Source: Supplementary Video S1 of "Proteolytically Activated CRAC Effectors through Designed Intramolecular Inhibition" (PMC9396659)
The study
The authors engineer PACE, a protein built from CAD, the part of STIM1 that opens the plasma-membrane calcium channel Orai1. Coiled-coil peptides (P3 and P4) are attached to CAD through TEV protease cleavage sites, with the intention of keeping it inactive until cut. PACE carries an mCherry tag.

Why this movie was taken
To follow cytosolic calcium over time when the protease is switched on chemically. Live cells (HEK293T on the title card; HEK293 in the text) express PACE and a split TEV protease whose halves are brought together by rapamycin (RAPA). They are loaded with the ratiometric calcium dye CalRed, excited at 488 nm: emission at 497-545 nm is from the calcium-free form, 617-696 nm from the calcium-bound form. Confocal, 40x objective. After a title card, two panels appear side by side, probably the two emission channels, but they are unlabelled in the frames seen. Scale bars 50 µm. The printed clock is unreadable in the last frame; frame interval and moment of RAPA addition are not given.

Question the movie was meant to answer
Does the CalRed signal change after rapamycin is added, and if so when and in which cells?

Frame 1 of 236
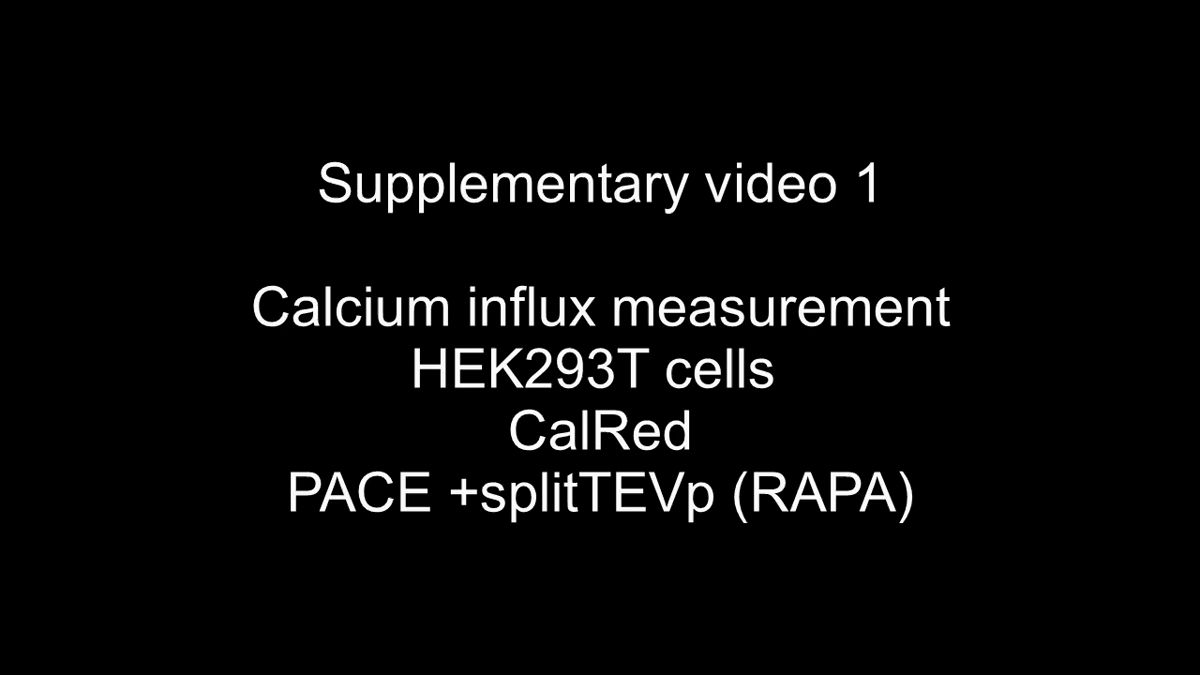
HEK293T cells normally keep cytosolic calcium near 100 nM, about ten-thousandfold below the medium, so even a few open plasma-membrane channels can raise it. In native store-operated entry, STIM1 senses calcium loss from the ER, unfolds, and presents its CAD segment to Orai1, which opens. CAD alone can open Orai1 without store depletion, and PACE exploits this: the P3 and P4 coiled coils are meant to hold CAD inactive until TEV protease cuts them away. Rapamycin should join the split protease halves, usually through FKBP and FRB domains, though the fusion partners are not given here. Dimerization, protease refolding, cleavage, coil release and Orai1 binding must then follow in sequence, so I would expect a lag of minutes rather than an instant rise, and differences between cells according to how much of each component they express.

CalRed reports the result: calcium binding should lower the shorter-wavelength emission and raise the longer one. Opposite changes would argue against dye loss or focus drift, although PACE's mCherry could add a steady background to the longer band.

This frame is only the title card, naming the cells, dye and constructs. It shows no cells, so their resting calcium and PACE's tightness before rapamycin remain unknown.

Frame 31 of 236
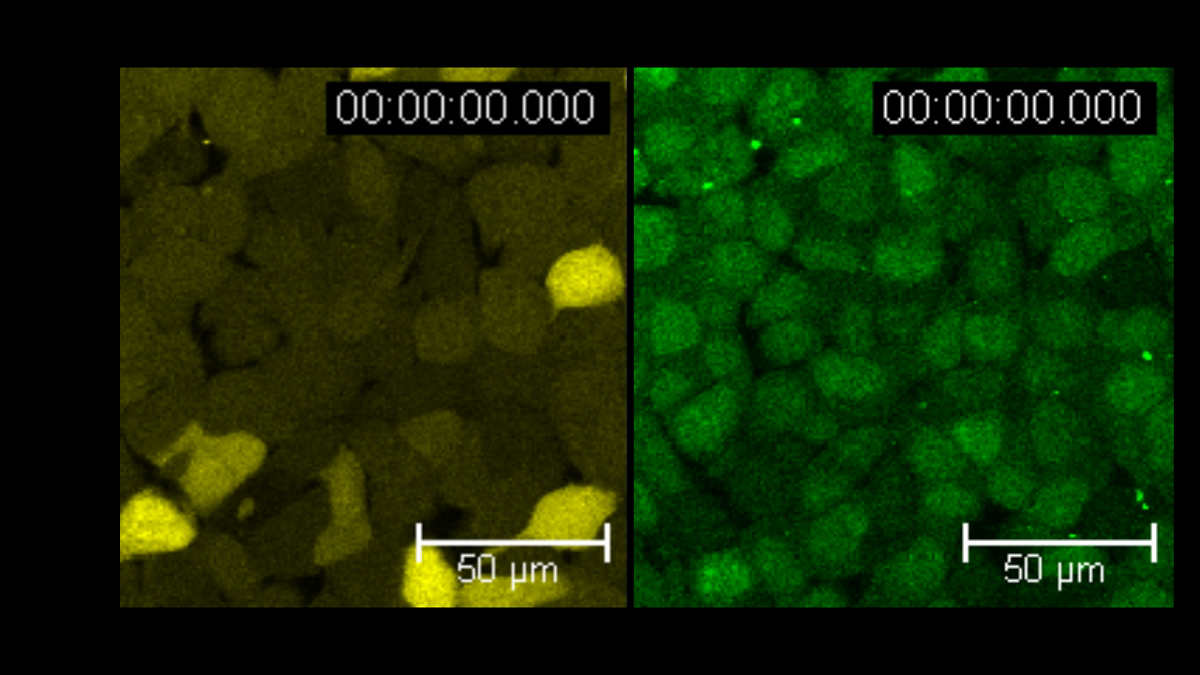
Even at clock zero the HEK cells are not uniform, so some may already have high calcium. Most share moderate signal in the panel that is probably calcium-free CalRed and little in the other, as expected of tightly packed cells whose pumps hold resting calcium low. A scattered minority, with sharply defined bodies beside dim neighbours, shines strongly in the probable calcium-bound band. Matched by scale bars and gaps between cells, several of these seem to lie where calcium-free signal is weak.

That reciprocal pattern fits raised calcium, perhaps because highly expressed PACE leaks, its coils imperfectly restraining CAD, or because protease halves reassemble spontaneously. Alternatively, these cells are simply rich in PACE's mCherry and loaded with little dye, or are unhealthy. The mosaic would suit uneven transfection.

With only one cell image so far, no rapamycin response can be judged. Changes within each cell, in both bands, must decide.

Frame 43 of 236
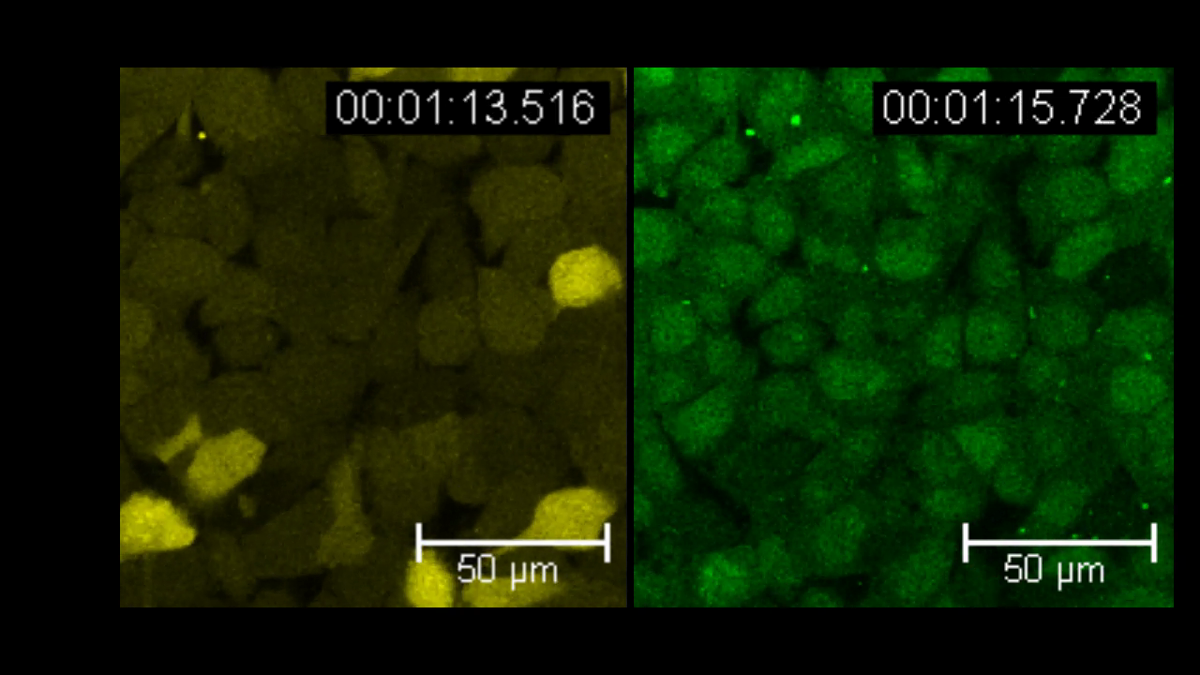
The cells show no convincing calcium rise over about 74 seconds. Most stay dim in the probable calcium-bound band while their other emission holds nearly steady until about 1:01, so their pumps still seem to balance calcium leak. If rapamycin is already present, which is not marked, the chain from protease assembly to Orai1 opening has not yet visibly delivered calcium.

The bright minority keeps its identity, and its most intense members stay nearly constant for the first minute. That argues against brief calcium spikes, but fits either steady mCherry-PACE or sustained calcium entry.

Late in the interval both bands fade together by roughly a seventh. One bright cell abruptly loses a connecting strip and appears as two profiles, while gaps widen elsewhere and a nearby elongated cell dims. Such simultaneous changes suggest a new optical plane, perhaps from a disturbance during drug addition, rather than retraction or calcium loss. The bands are recorded about two seconds apart, which matters little for a minutes-long response.

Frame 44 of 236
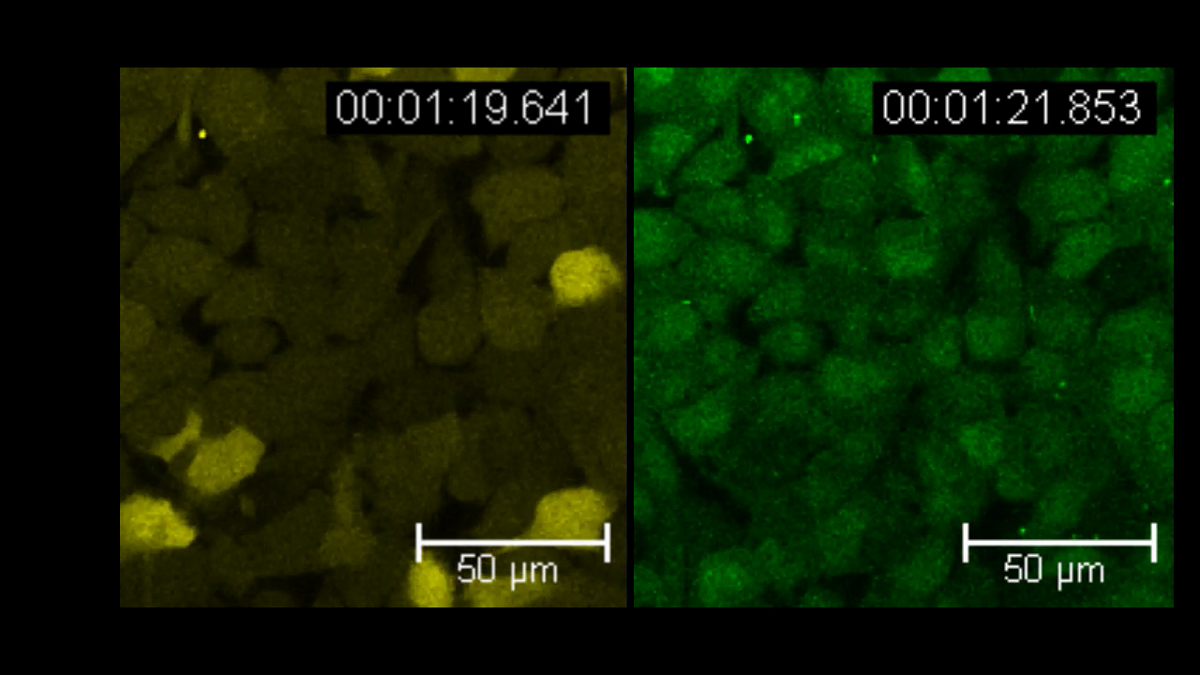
The cells still show no calcium rise over these six seconds. The elongated cell beside the bright group fades further in the probable calcium-bound band, and the bright cells dim slightly, yet the calcium-free emission also weakens across many cells rather than rising. Falling calcium should move the two bands in opposite directions, so this shared loss says little about pumps or Orai1.

Many cell outlines change at once: gaps open between neighbours, and one cell right of centre now shows a longer body in the calcium-free band. HEK cells are unlikely to remodel together that fast, so the slide into a different optical plane probably continues, which supports the earlier reading. Darker patches inside the brightest cell at the edge probably mark organelles that exclude dye or mCherry, newly crossed by this plane.

The bright minority is otherwise the same set of cells, with no new recruits, so any rapamycin-triggered cleavage has yet to show itself as calcium entry.

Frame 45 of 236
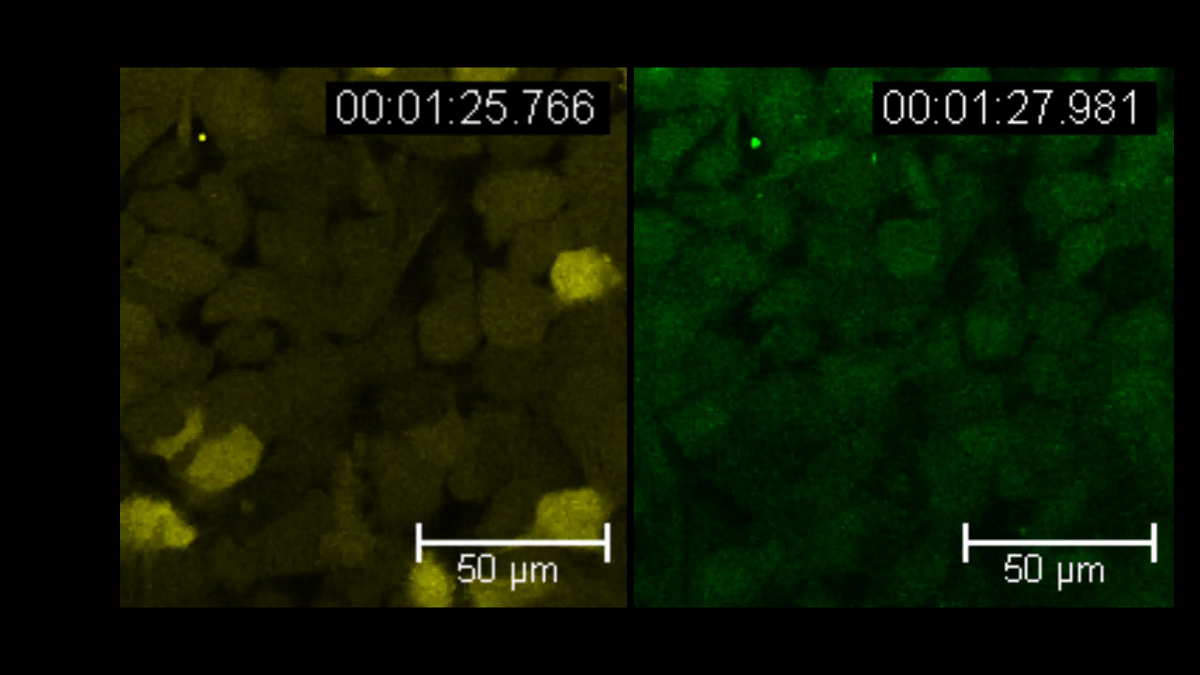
The HEK cells lose about a third of their probable calcium-free CalRed emission within about six seconds, but this cannot yet be called calcium entry. The loss is nearly field-wide and erases internal detail in many cells, while the probable calcium-bound band also falls, by about a tenth in the dim cells and somewhat more in the bright ones. The bright minority is the same and no new cell joins it.

The unequal loss is not what a single fixed defocus would give, although the bands are scanned about two seconds apart, so a plane still moving would hit the later scan harder. Calcium binding to CalRed should lower the calcium-free band while raising its partner, and no cell shows that pairing here. PACE-driven Orai1 opening should also probably follow each cell's expression, giving a mosaic, whereas this drop is nearly synchronous, including in cells with little long-wavelength signal. A disturbance from adding solution, or continued defocus, is therefore more likely. A sustained low calcium-free signal with a rising calcium-bound band would favour entry; recovery would favour disturbance.

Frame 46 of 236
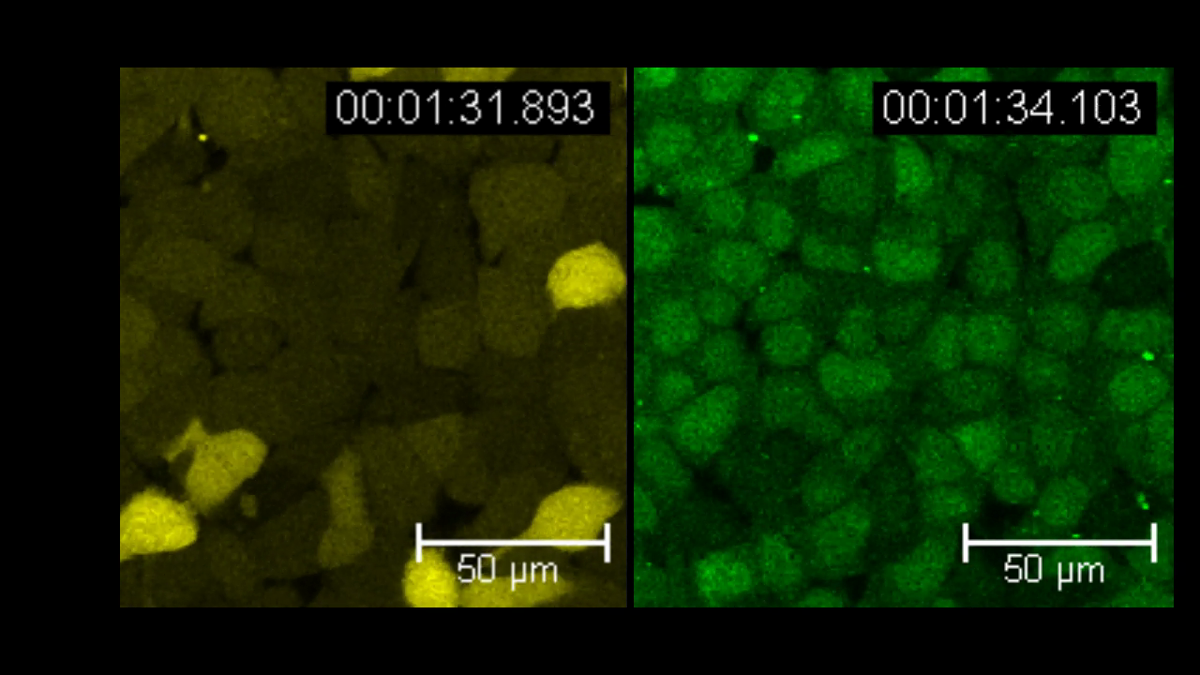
The HEK cells regain calcium-free CalRed signal across the field within about six seconds, so the previous dip was probably a focal disturbance, not calcium entry. The bright cells also strengthen in the probable calcium-bound band, the elongated cell beside them reappears, and the split cell's two profiles rejoin. Both bands rise together, whereas a calcium change should drive them apart. This looks like refocusing into the cell layer after solution was added. No addition is marked, but the paper's companion recording with abscisic acid jumps at nearly the same clock time (1:24), which makes inducer addition near here plausible.

In this plane, smooth ovals about 15 µm across stand out in the calcium-free band and look smaller than many whole-cell outlines in the other. They are probably nuclei, which small dyes often enter freely.

Several bright cells still coincide with dark patches in the calcium-free band, most clearly the one near the right edge. Defocus therefore does not explain their reciprocal pattern, but high resting calcium and mCherry-PACE with poor dye loading remain unresolved. No new cell has joined them, so rapamycin-driven entry is still not evident.

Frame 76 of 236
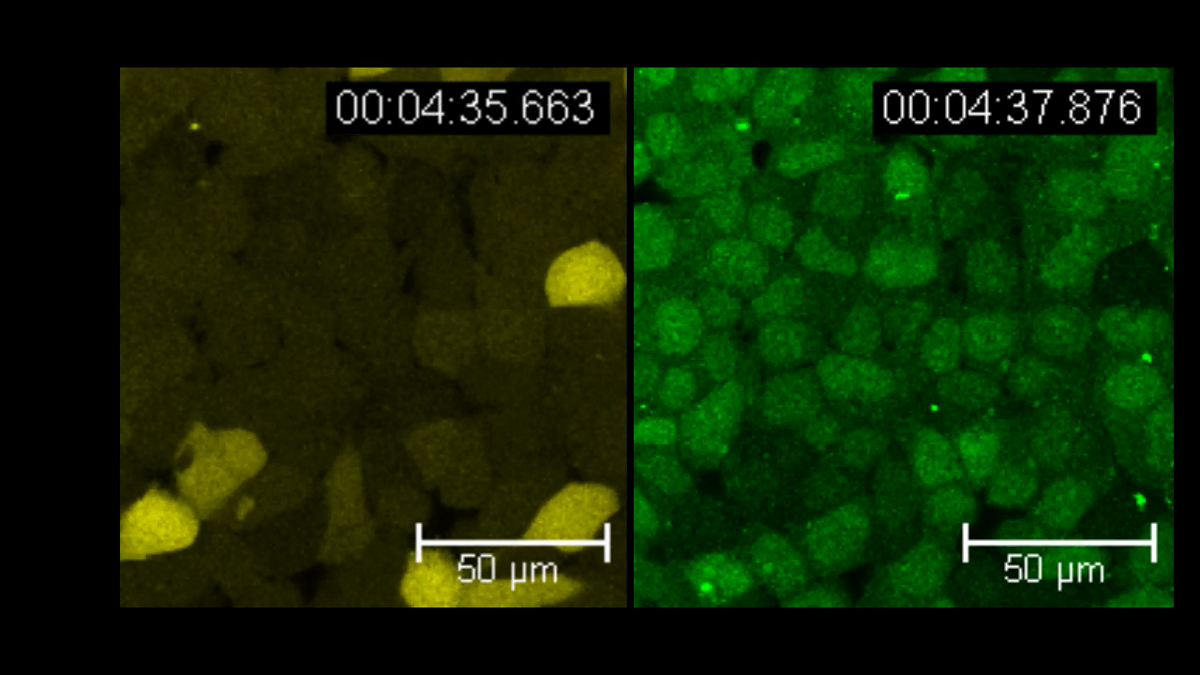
The HEK cells first settle to a slightly lower calcium level, then hold it. Until about 3:10 most dim cells lose probable calcium-bound CalRed signal while their calcium-free emission stays level or rises, so the band ratio falls by about a sixth; it then stays flat to 4:36. The elongated cell beside the bright group shows this clearly, dimming in one band and brightening in the other, as do the central-right pair. Pumps could be clearing calcium raised before or during the disturbance near 1:30. Bleaching fits poorly, because it should not stop at 3:10 or raise the other band; a slow focal shift may contribute. If rapamycin is present, the chain from TEV reassembly to Orai1 opening is still lagging.

The bright right-edge cell behaves differently. It fades steadily in the long-wavelength band while its matching patch stays dark in the other, which favours slowly bleaching mCherry-PACE as the source of its signal.

That cell also smooths its pointed top and squares its lower border, while another bright cell draws in its side extension around a dark pocket. Over minutes, this could be ordinary cortical remodelling, though a shifting optical plane may contribute.

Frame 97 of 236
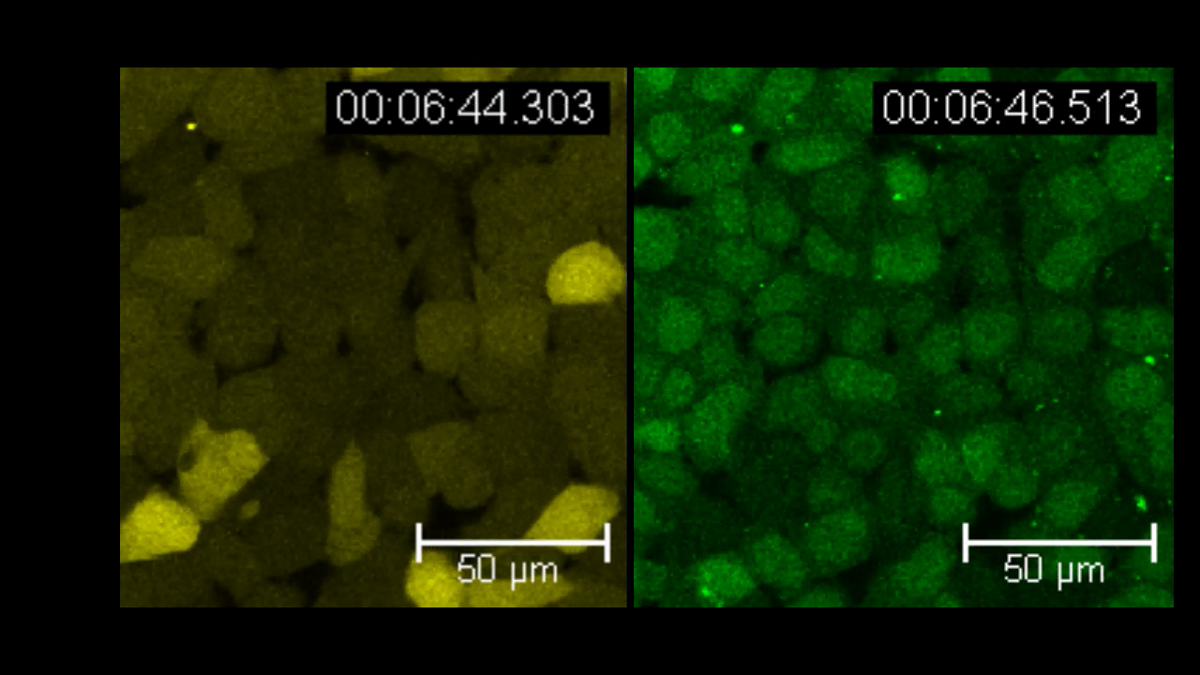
The HEK cells now gain calcium, and nearly all of them take part. From about 5:12 the probable calcium-bound CalRed band rises while the calcium-free band falls. By 6:44 all 42 dim-cell positions measured show both changes, and the band ratio is about 1.5 times its level at 3:10–5:06. Onsets spread over about a minute, roughly 5:18 to 6:26; the central-right pair, the left-edge cells and the elongated cell respond clearly. Gaps stay small until late, so a moved plane explains this poorly, and bleaching cannot raise one band.

The lag would suit TEV assembly, PACE cleavage and Orai1 opening, though rapamycin timing is unmarked. In other cells, rapamycin-joined TEV cut only part of a reporter in 20 minutes (PMC2760398), so partial cleavage would have to suffice. Dim cells with little sign of mCherry respond too, so either little PACE is enough or something reaching every cell contributes.

The bright minority is not uniform. Its split lower-left member rises in the bound band while its calcium-free signal falls, whereas the right-edge cell keeps fading, probably as mCherry bleaches.

Small gaps open near the end, through contraction or a focal shift.

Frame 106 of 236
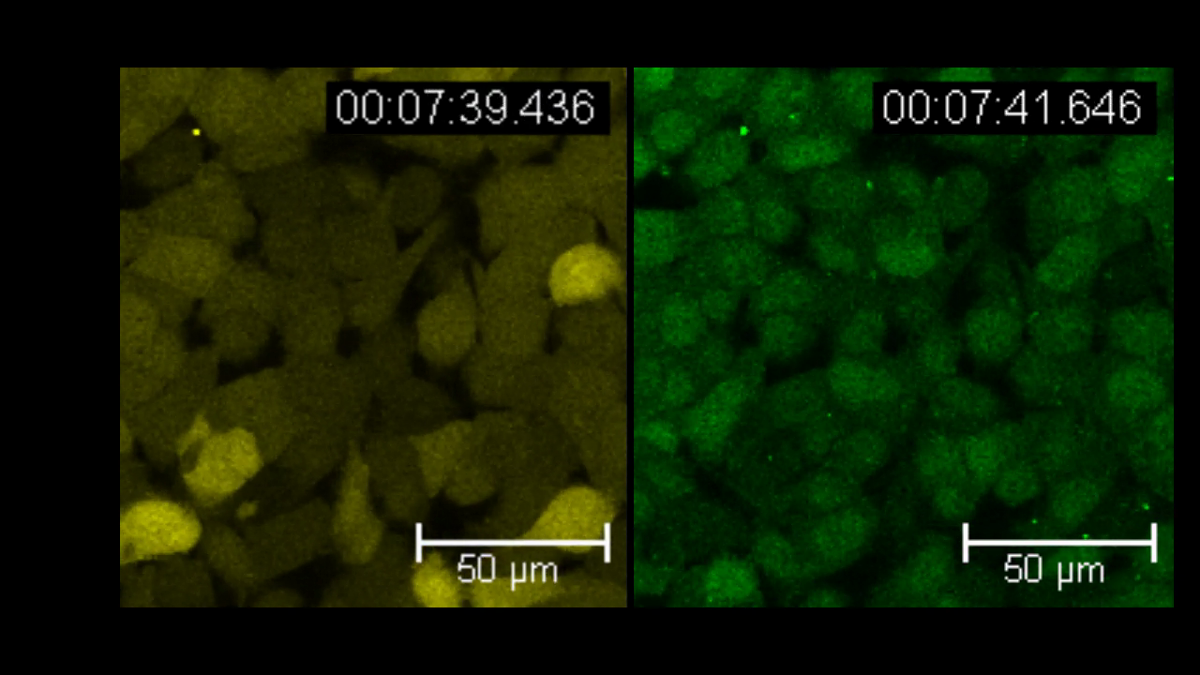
The HEK cells extend the calcium entry that began in the last interval. The band ratio climbs from about 1.5 to 1.9 times the 3:10–5:06 level and rises in almost every cell. Formerly dim cells, including those along the left edge and upper right, gain modest probable calcium-bound CalRed signal, while calcium-free emission falls by about a fifth. Even cells that dim in the long band, such as the elongated one, lose calcium-free signal faster, so their ratio still rises. This is what influx gradually outrunning the pumps would do, but unmarked rapamycin timing still prevents attributing it to PACE cleavage.

Gaps widen progressively from about 7:00 in both bands. One of the central-right pair narrows and separates from its partner, leaving slender processes nearby. The same process and gap appeared within seconds near 1:20, when the plane shifted, so a plane sliding toward the base of the layer is the likelier cause; calcium-activated contraction remains possible.

The final six seconds look like a further focal step, with both bands dropping. The right-edge bright cell dims, which still fits a large mCherry contribution, while the split bright cell holds its long-band signal as its calcium-free signal falls.

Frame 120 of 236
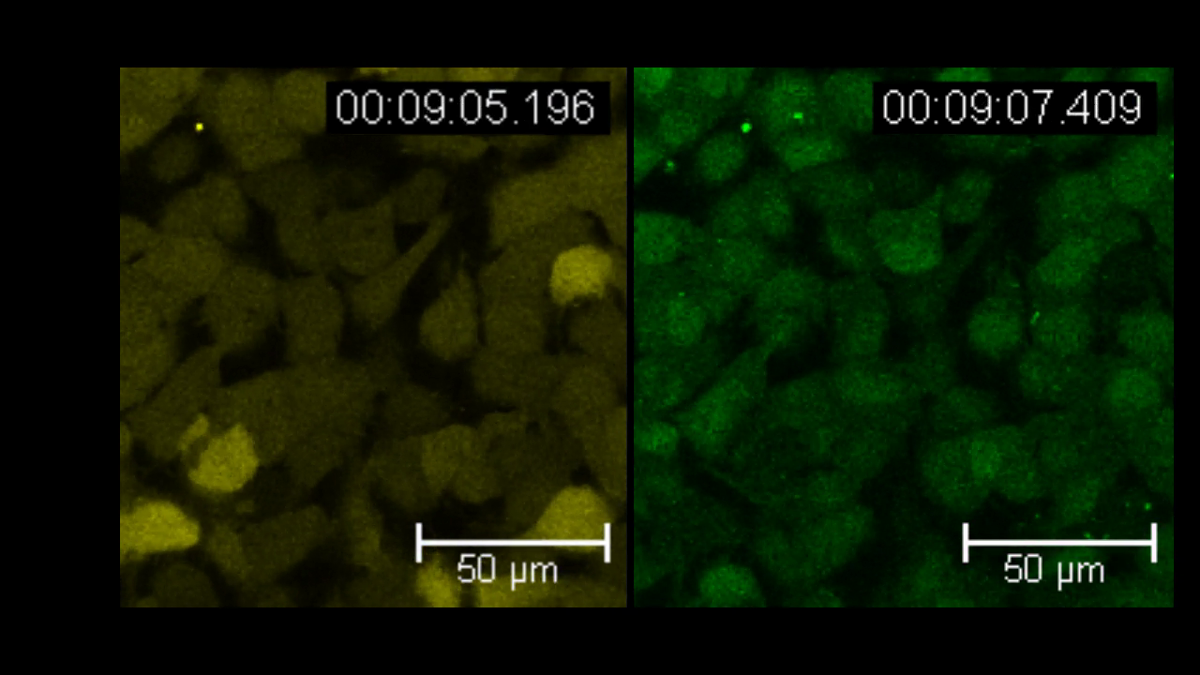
The HEK cells hold the calcium level they reached, rather than losing it. Over about 86 seconds both CalRed bands weaken, most from about 8:40, but they weaken together, so the band ratio stays near 1.9–2.0 times the 3:10–5:06 level. A true fall in calcium should have raised the calcium-free emission. The late shared dimming is better read as defocus, and influx and pumping are probably close to balance.

The plateau hides differences between cells. By 8:34 the left-edge cell and the central-right pair have lower ratios, because calcium-bound signal drops while calcium-free signal holds or recovers. Meanwhile the upper-right cells and the tapered cell in the centre go higher. Cells with different amounts of cleaved PACE, pumps or calcium stores could diverge this way, although none of these is visible.

Gaps around several central cells widen in both bands, leaving the tapered cell with a clearer process. The elongated cell near the bright group fades mostly after 8:35, as in the earlier focal excursion, so a moving optical plane probably makes the cells look more separated than they are. The bright minority dims too but keeps its identity.

